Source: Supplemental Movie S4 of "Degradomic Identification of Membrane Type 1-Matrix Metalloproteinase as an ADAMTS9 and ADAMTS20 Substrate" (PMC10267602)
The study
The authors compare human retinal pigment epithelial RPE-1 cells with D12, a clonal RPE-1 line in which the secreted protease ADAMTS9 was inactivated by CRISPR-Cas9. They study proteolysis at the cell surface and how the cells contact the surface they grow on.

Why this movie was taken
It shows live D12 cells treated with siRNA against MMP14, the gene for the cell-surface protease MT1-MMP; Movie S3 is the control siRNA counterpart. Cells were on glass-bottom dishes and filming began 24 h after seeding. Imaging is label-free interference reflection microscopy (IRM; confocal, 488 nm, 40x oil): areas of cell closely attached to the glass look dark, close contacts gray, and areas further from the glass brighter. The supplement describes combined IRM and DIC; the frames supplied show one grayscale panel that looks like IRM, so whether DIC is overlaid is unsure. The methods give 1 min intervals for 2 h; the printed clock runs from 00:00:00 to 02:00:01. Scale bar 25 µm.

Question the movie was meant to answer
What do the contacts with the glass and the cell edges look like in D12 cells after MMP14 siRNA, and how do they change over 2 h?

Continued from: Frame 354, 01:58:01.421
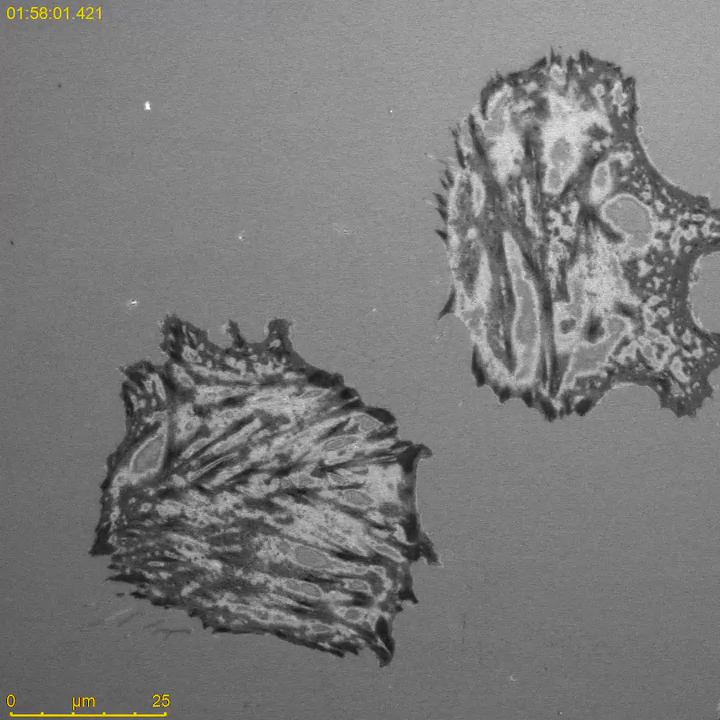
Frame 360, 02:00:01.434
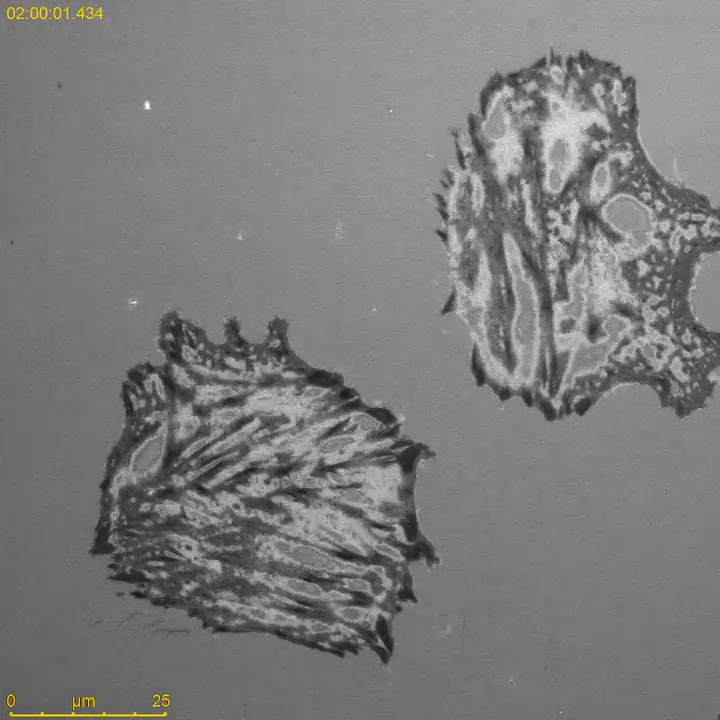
The upper cell undoes its recent re-spreading only in places: at the top of the flank, membrane draws back by about 1 µm around a dark adhesion, and it lifts away from patches of close contact farther down, while most edge contacts hold. Along the middle of the flank the recent 2 µm gain remains, so withdrawal has not resumed there. Near the flank's top, contact inside a raised pocket lets go, leaving one larger grey-centred pocket; another extends upward beside the long streaks, which still persist. Cortical tension probably lifts membrane between bundles that stay anchored.

The lower cell's middle upper projection thickens as close contact fills it, probably through actin assembly, while its neighbour narrows slightly. The central pocket's grey core spreads leftward again, so its late shrinkage was temporary.

The film ends with both cells well anchored and locally switching between attachment and release. The balance is not even, though: outer advance with flank withdrawal has carried the upper cell at least 6 µm toward its outer side over 2 h, and the lower cell has shifted about 3 µm toward its upper margin. Whether MT1-MMP knockdown contributes cannot be told from these two cells.

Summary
These cells grip glass through integrin adhesions, probably under myosin tension, while actin assembly probably pushes out their edges. Over 2 h they stayed well spread but continually remodelled, and both shifted slowly.

From 0:00 to 1:10, lobes advanced along the upper cell's outer side and the lower cell's upper margin, and some reversed. The upper cell's opposite flank began releasing at its lower end (0:20–0:36), thinned to isolated adhesions along most of its length by 1:04, and lost some of these by 1:10. The lower cell's trailing corner re-extended at 0:24, withdrew by 0:44, then collapsed in steps between 1:12 and 1:22 after its membrane had lifted just inside the edge; a further stretch of lower edge followed by 1:34. From about 1:30, a raised pocket grew beneath its middle. Late re-spreading was only partly undone: part of the upper cell's flank kept about 2 µm.

The upper cell's flank drew in by about 5–7 µm along its middle and lower parts while its outer lobes advanced beyond the frame, moving the cell at least 6 µm. The lower cell moved about 3 µm toward its upper margin as its footprint grew by about 14%. The full span also changes one reading: the streak arrays persisted only as a class, because the fan lost its single convergence and the upper cell's streaks were rearranged.

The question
The movie answers the descriptive question clearly for two cells. Contacts are long dark streaks, short edge adhesions and broad grey close-contact lobes, with raised membrane between them (0:00). Edges are lobed and scalloped, with pointed anchors and retraction fibres. Contacts persist in many places, but edge adhesions release locally (1:04–1:34), streaks fragment beneath the lower cell (1:38–1:40), and raised pockets become larger and smoother-edged (compare 0:00 with 2:00). The darkest contact falls from about 45% to 35% of the lower cell's footprint and from 36% to 28% of the upper cell's visible footprint, although a small focus change could contribute. Lobes advance over the same period, leaving deep concavities in the upper cell (1:40, 2:00).

It does not show whether MMP14 siRNA causes any of this. Control cells in Movie S3 also have streaks, pointed edges, grey-centred raised pockets and retraction fibres, and one control cell's pole recoils more than 10 µm, so none of these features is specific to the knockdown. In another retinal pigment epithelial line, MMP14 is needed for matrix degradation at focal adhesions (PMC6706427), but this film does not report matrix. A test needs more cells and confirmed knockdown. IRM reports membrane–glass distance, not adhesion proteins.

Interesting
1. Membrane lifted just inside the edge before the edge released, in both cells (0:14–1:10; 1:10–1:22; 1:24–1:34) and at the recoiling pole in the control movie. The delay ranged from minutes to about an hour, so lifting alone does not set the time of release. It may shift load onto the outer adhesions until they fail. I am confident of the order but not the cause. Paxillin imaging with IRM, traction microscopy and mild myosin inhibition would test this.

2. Smooth pockets with grey centres grew, merged and split while neighbouring streaks held, and enlarged under the lower cell's middle after the streak between two raised strips broke. They may be membrane domes shaped by cortical tension or trapped fluid. The pockets are clear, but their height is uncertain. Multi-wavelength IRM could measure height, and osmotic shifts or labelled actin could separate the causes.

3. The upper cell's lobes carried small raised spots within close contact from the start. Their density roughly doubled by about 0:32 and then held steady as the lobes advanced, so new spots formed with new lobe area. These could be ventral invaginations, endocytic structures or gaps between new adhesions, with low confidence in any of these. TIRF of membrane, clathrin, actin and paxillin, plus a dye filling the space beneath the cell, would distinguish them.

